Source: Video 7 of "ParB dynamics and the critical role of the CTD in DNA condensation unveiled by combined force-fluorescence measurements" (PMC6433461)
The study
The authors combine lateral magnetic tweezers with TIRF microscopy to control the pulling force on single DNA molecules while imaging the Bacillus subtilis chromosome-partition protein ParB on them. They ask how ParB binding relates to DNA organisation and what the protein's C-terminal domain does. This is a purified, cell-free system.

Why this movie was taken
It shows full-length ParB without added free C-terminal domain. A DNA of about 24 kbp lacking parS is tied at one end to the coverslip and at the other to a 1 µm magnetic bead, pulled sideways by a magnet. ParB (250 nM, 4 mM Mg2+ buffer) carries Alexa Fluor 488; green shows this protein, and the DNA itself is not dyed. Beads may also glow because extra ParB-coated DNA is bound to them. In these experiments the magnet is moved away to lower the force from 1 to 0.2 pN; the moment is not marked. Single panel; the printed clock runs from 0:0 to 1:13 (apparently min:s), played 5x faster. No scale bar.

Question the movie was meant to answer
What happens to the ParB-coated DNA molecule and its bead when the pulling force is low?

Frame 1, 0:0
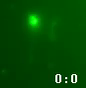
This cell-free system strips chromosome partition down to ParB, one DNA and a controlled pull. ParB is a dimer held together by its C-terminal domain, which also binds DNA without sequence preference. The central domain recognises parS, and contacts between dimers can bridge distant DNA segments. With no parS here, ParB must load non-specifically. In other work, such bridging condenses DNA when tension is low, whereas about 1 pN keeps it open. The experiment asks whether bridges can haul the bead toward the surface anchor once the force falls to 0.2 pN. Elastic recoil alone should shorten bare DNA by only about a fifth of its stretched length, so condensation must exceed that.

For now the tether appears extended: the bead, strongly lit by ParB probably on extra DNA it carries, sits well away from the far end of a very faint line, presumably the anchored DNA. ParB on that line barely rises above the background from free protein, so coverage may be sparse, or much of the DNA may lie too high in the evanescent field to be excited well. The line shows no bright cluster that would indicate condensation. A second faint strand nearby is probably another ParB-bound DNA.

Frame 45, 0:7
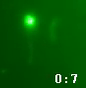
The tether is still holding its length: over these seven seconds ParB has not drawn the bead toward the surface anchor, and no bright cluster has formed on the DNA. Either the pull is still strong enough to outcompete bridging, or too few dimer-to-dimer contacts have formed yet for net shortening. At the end the bead jumps sideways by about a tenth of the tether's length within roughly half a second, keeping its distance along the pulling direction. That is several times its wander over the previous six seconds, so ordinary Brownian motion on the tether is an unlikely cause. The bead may have turned about an off-centre DNA attachment, or the direction of pull may have shifted slightly. Neither is reeling in by ParB, and the unchanged length gives no sign that the force has dropped.

ParB now traces the DNA as a slightly more continuous line from near the bead to the anchor, consistent with more dimers binding non-specifically. The background and the neighbouring strand have brightened too, so deeper illumination or more free protein could account for this. The neighbouring strand also keeps its length. Visible ParB binding without shortening suggests that occupancy alone is not condensation.

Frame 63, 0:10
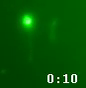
ParB has still not begun to condense this DNA: over these three seconds the bead comes no closer to the surface anchor, and the line of bound protein still spans the gap without a bright cluster. Bridges between ParB dimers are therefore either too few or too short-lived to produce net shortening against the present tension, which is probably still the higher one because even elastic recoil is absent.

The bead does not swing back to where it was before 0:7. It now wanders about its new sideways position, so that move was a lasting realignment of bead and tether rather than one Brownian excursion. The realignment left the tether's length unchanged, so it is no sign of ParB activity. ParB on the anchored DNA keeps about the same brightness, so the earlier hint of rising occupancy has not continued. The neighbouring strand keeps its length too.

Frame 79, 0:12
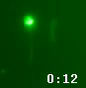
ParB still has not shortened this DNA: the bead keeps its distance from the surface anchor and no bright cluster appears along the tether, so any bridges between dimers are not yet producing net condensation. The bead drifts slightly sideways until it sits almost in line with the anchor, and the ParB-marked DNA between them looks straight and narrow. That fits a tether still under tension near the earlier value, since its length has not relaxed.

At the very end the free-protein background falls by about a fifth and the bead and the DNA next to it dim a little. ParB on the anchor-side DNA, which lies closest to the glass, does not dim, and neither does a fluorescent spot fixed to the surface. A general weakening of excitation should dim these as well. More likely the evanescent field now reaches less far into the solution, so protein higher up is lit less. ParB binding therefore persists, and the change is not evidence of ParB leaving the DNA. The neighbouring strand keeps its length as well.

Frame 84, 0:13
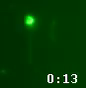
ParB has still not condensed the DNA: over about a second the bead keeps its distance from the surface anchor, moving only by small thermal jitter, and the ParB-marked tether still runs straight between them without a cluster. Any bridges between dimers remain too few or too transient to shorten it against the present tension, whose value the frames do not reveal.

The free-protein background, the bead and the neighbouring strand go on dimming, yet ParB on the anchor-side DNA and the fixed spot on the glass keep their brightness. That split again favours a shallower evanescent field over weaker excitation, and it argues against ParB dissociating, which should thin the anchor-side line too. ParB is still bound along the tether, probably through non-specific contacts. The neighbouring strand becomes harder to see but keeps roughly its former extent, so its fading is not evidence of compaction. Some of it may lie higher above the glass than the anchored end of the main tether.

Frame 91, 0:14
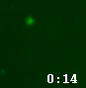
ParB has not shortened the DNA in this second: the bead keeps its distance from the surface anchor with only slight jitter, so bridging has not yet produced net condensation. The holding bead also argues against a broken tether, since a freed bead should be pulled toward the magnet.

The ParB line on the DNA is almost lost by the end, including for the first time its anchor-side half, but this is unlikely to be dissociation. The free-protein background, bead and neighbouring strand drop with it in a fraction of a second. Shortly before, the background and bead brightened together and the bead-side line returned, faster than emptying and refilling of the DNA would readily explain. The fixed spot on the glass keeps its brightness throughout, so the laser has not simply weakened. An evanescent field that is fluctuating and becoming shallower fits better, perhaps from an adjustment of the instrument; whether the magnet was being moved cannot be told. While the signal is this low, bead position is the only reliable readout: it excludes large-scale compaction, but not changes in ParB occupancy or small local bridges.

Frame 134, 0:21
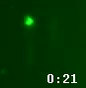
ParB is still bound along the DNA and still has not condensed it: over these seven seconds the bead keeps its distance from the surface anchor, with only slight sideways jitter. The tether reappears as a faint line over its former length, clearest in the half nearer the anchor and without a cluster. The anchor-side line regains the brightness it had before 0:14, which supports the view that its near-disappearance was optical rather than loss of ParB.

The illumination does not return to its earlier state. The free-protein background settles at about half its level at 0:10, and ParB on the bead-side DNA stays much weaker than before. A lastingly shallower evanescent field explains both, because the DNA rises away from the glass toward its attachment on the 1 µm bead, and tethers of this kind often lose their bead-side part from view for that reason (PMC5831119). That stretch need not be ParB-free. The bead now flickers several-fold in brightness while the background stays nearly steady, and is bright at the end, as expected if it bobs vertically in the shallower field. If the force has already dropped, bridging has not yet overcome it; more likely, the tether is still held at about 1 pN.

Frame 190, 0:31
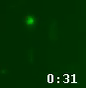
ParB has still not condensed this DNA: ten more seconds pass with the bead at the same distance from the surface anchor, apart from slight sideways jitter. The ParB line keeps its anchor-side end and gathers into no cluster, so bridges that formed were too few or too short-lived to shorten the tether. A lasting drop to 0.2 pN should also have let even bare DNA recoil by about a fifth, so the unchanged length suggests the pull is still near 1 pN.

The bead goes on brightening and dimming while the free-protein background changes much less, and at the end it dims although the neighbouring strand stays visible. Vertical bobbing in the evanescent field is the likely cause; in related experiments a bead held at high force likewise leaves the evanescent field now and then (PMC5831119). The bead-side half of the line fades again at the end, more likely because that DNA rises with the bead than because it loses ParB.

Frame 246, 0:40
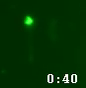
ParB has still not condensed this DNA: over nine more seconds the bead stays as far from the surface anchor as before, shifting only slightly sideways, and the anchor-side end of the line does not move. Bound ParB gathers into no lasting cluster, so bridges are still not producing net shortening. The absence of even elastic recoil still favours a pull near 1 pN.

The bead dims and recovers more than once while the free-protein background stays nearly steady, supporting vertical bobbing in the evanescent field over changing excitation. By the end the bead is bright and ParB is again faintly traceable along the bead-side DNA, as expected if bead and adjoining DNA dip toward the surface together. The two do not always vary in step, so this remains tentative, but the line's return argues against lasting ParB loss there. The neighbouring strand looks slightly bowed at the end, possibly from thermal bending, but it is too faint to indicate lower tension.

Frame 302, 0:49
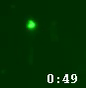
The tether has begun to shorten, the first sustained change in this movie. The bead holds its distance from the surface anchor until about 0:46, edges inward by 0:48, then moves clearly closer by 0:49. It covers roughly a tenth of the tether's length, more than the earlier jitter along the pulling direction, while the anchor-side end of the DNA does not move toward it.

The abrupt start after a long hold probably means the magnet is now being withdrawn. So far elastic recoil could explain all of it, because bare DNA should lose about a fifth of its length on going from 1 to 0.2 pN. Lower tension should also let ParB dimers bridge DNA segments that thermal bending brings together, but bridging is not yet needed to explain this movement. ParB still marks the anchor-side DNA as a faint line without a cluster. Continued inward travel beyond the elastic limit would point to condensation.

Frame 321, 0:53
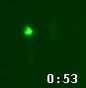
The tether keeps shortening and is now near or just past what elastic recoil alone allows, so ParB bridging is becoming a plausible contributor. The bead pauses until about 0:50, creeps toward the surface anchor until 0:52, then steps clearly closer by 0:53, while the DNA's anchored end stays nearly fixed. Since the long hold, the DNA has lost roughly a quarter of its length or slightly more, against about a fifth expected for bare DNA going to 0.2 pN. That excess is small given the faint anchor end, so it is not yet proof of condensation.

ParB now marks a more diffuse line reaching closer to the bead, and the bead has drifted sideways, both consistent with slacker DNA undergoing larger thermal bends. Such bends should bring ParB-bound segments together and favour bridges. Uneven inward progress could reflect successive bridging, but gradual magnet withdrawal or Brownian motion would also produce it. No bright ParB cluster has formed on the DNA.

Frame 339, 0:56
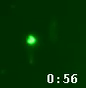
ParB is now condensing the DNA: the bead has been hauled inward until the tether has lost nearly half its held length, about twice what elastic recoil to 0.2 pN allows. Bare DNA would need a pull below about 0.1 pN to become this short, so bridging between ParB dimers is the better explanation, although the force is not measured here. The bead waits briefly, steps in at 0:54, slips slightly back, then advances steadily to 0:56. That fits bridges gathering DNA piecemeal against a weak pull, with occasional give, though Brownian motion could cause the slip.

ParB on the remaining DNA becomes somewhat brighter, with a small spot near the surface anchor in the last second. This may be an early bridged cluster, or slack DNA sampling the evanescent field more fully. The bead brightens too, probably as it sits closer to the surface. The neighbouring strand does not shorten, so it is probably held at both ends.

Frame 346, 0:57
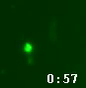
ParB goes on condensing the DNA, and quickly: in about a second the bead travels roughly another sixth of the original held length, leaving the tether at little more than a third of it. Bare DNA would be this short only at about 0.05 pN, well below the intended 0.2 pN, so ParB bridging is now clearly favoured over elastic recoil. The bead pauses briefly, advances, hesitates near 0:57 and steps in again without a clear slip back. That suggests bridges capture DNA faster than the pull opens them, each contact probably bringing neighbouring ParB-bound segments within reach.

ParB near the surface anchor has become a broader, brighter patch, while the free-protein background and a fixed spot on the glass do not change, so stronger excitation does not explain it. More DNA and ParB are probably packed into less length, though the remaining DNA may also lie closer to the surface. The bead's slight dimming at the end is within its usual flicker. The neighbouring strand keeps its length.

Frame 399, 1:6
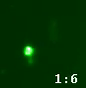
ParB condensation makes one last gain and then stops. The bead moves in again by 0:58, leaving the tether at a little more than a quarter of its held length, then hardly moves until 1:6. The shortening is not undone, so whatever holds the compacted state does not open over about eight seconds.

The halt need not mean that bridging has reached balance with the pull. A bead on a tether this short at 0.2 pN should still wander sideways by roughly 0.2 µm, yet this one's sideways wander has fallen about twentyfold from its level during the long hold. It also rests off the line of pull through the anchor. It has probably become stuck to the surface, or ParB-coated DNA on it has been caught there, leaving the remaining DNA unable to shorten further. A tightly bridged tether could also restrict it, though hardly this completely. Its bright, steady ParB signal, after the flicker seen earlier, fits a bead held low in the evanescent field.

ParB marks a short stub of DNA to the anchor, and the patch there is now several times brighter than at 0:53 while the free-protein background is unchanged. The neighbouring strand keeps its length.

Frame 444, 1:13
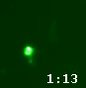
The compacted state persists to the end of the movie: the bead neither moves closer to the surface anchor nor gives back any length, so the DNA has stayed at a little over a quarter of its held length for about 15 seconds. Many weak ParB bridges could hold it this way even while individual contacts open and re-form. The near-absence of bead wandering, however, still suggests sticking to the surface, so this stability cannot be credited to bridging alone. Raising the force might not separate the two: in a companion movie with the same labelled ParB, a shortened tether regained only about half its lost length when the force was raised, while its bead kept wandering. Adding free C-terminal domain, which takes ParB networks apart in other work (PMC5731820), would be a better test. The evidence for bridging remains the inward travel before the halt, which went well beyond elastic recoil to 0.2 pN.

ParB still marks the short stub to the anchor, with only small flicker in its brightness. The neighbouring strand alternates between straight and slightly bowed while its ends hold, consistent with thermal bending of DNA fixed at both ends, where bridging could not pull the ends together.

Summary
Dimers of full-length ParB bind DNA lacking parS non-specifically. In other work, contacts between dimers bridge distant segments, while tension keeps them apart. From 0:0 to about 0:46 the bead kept its distance from the surface anchor, though ParB was traceable along the DNA. Binding alone therefore did not condense it, probably because the pull was still near 1 pN. At 0:7 the bead moved sideways by about a tenth of the tether's length and stayed there, a realignment without shortening. Between 0:12 and 0:14 the free-protein background fell to about half for the rest of the movie, and the bead and bead-side DNA dimmed, while a fixed spot on the glass did not. Apart from a brief dip at 0:14, the anchor-side ParB line also held. The evanescent field probably became shallower, so this is not ParB loss.

The bead began moving inward by 0:48, probably as the magnet was withdrawn. The tether had lost about a quarter of its length by 0:53, near the elastic limit, nearly half by 0:56 and almost three quarters by 0:58. Progress was uneven and fastest late, as expected if slack DNA offers more segments to bridge. The bead then stayed put until 1:13, leaving a short ParB-marked stub. Its sideways wander had fallen about twentyfold, so it had probably stuck to the surface, and bridging may not be what ended or preserved the shortening.

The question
When the pull is low, the ParB-coated DNA condenses and draws its bead toward the surface anchor. The movie answers this partly: the movement is clear, but its cause is inferred. The 0:0, 0:13 and 0:31 frames show the extended tether, 0:56 shows shortening well beyond the fifth that elastic recoil to 0.2 pN allows, and 1:13 shows a little over a quarter of the held length remaining. ParB bridging best explains the excess. A companion movie supports this: with excess free C-terminal domain, a similar tether shortened by only about a fifth over some eight seconds and then held. However, the force change is unmarked here and a pull far below 0.2 pN could shorten bare DNA similarly. In another companion movie with free C-terminal domain and no magnetic force, the bead came close to its anchor but moved away again. The final state here may involve sticking, and this is one molecule.

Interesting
1. ParB signal near the surface anchor rises about fivefold from 0:53 to 0:58, beginning as a small spot by 0:56, then stays steady while the free-protein background does not change. Condensation may gather DNA there, or slack DNA may simply lie closer to the surface. A companion movie shows a bright dot at the anchor of a tether that does not shorten, so a dot alone is not condensation, and earlier work found condensation uniform along the DNA (PMC5831119). Low confidence that condensation starts there. Dyed DNA imaged with ParB on many tethers would show whether clusters gain DNA and favour that end.

2. The neighbouring strand spans about three fifths of the main tether's held length and sometimes bows, yet forms no visible cluster. If it is the same DNA fixed at both ends, it should be slack enough to bridge, so bridging may be limited by something besides tension. It may instead be a shorter fragment. Low confidence. DNA of known length tied at set end spacings would test this.

3. The bead advances with pauses and one slip, then almost stops wandering after 0:58. Bridges may form and open in groups before surface sticking; magnet motion or Brownian motion could also explain the pauses. Sticking is likely, grouped bridging less so. Faster tracking at a fixed, known force would test grouping. Adding free C-terminal domain afterwards would test sticking, because it should release a bead held by bridges but not one stuck to the glass.

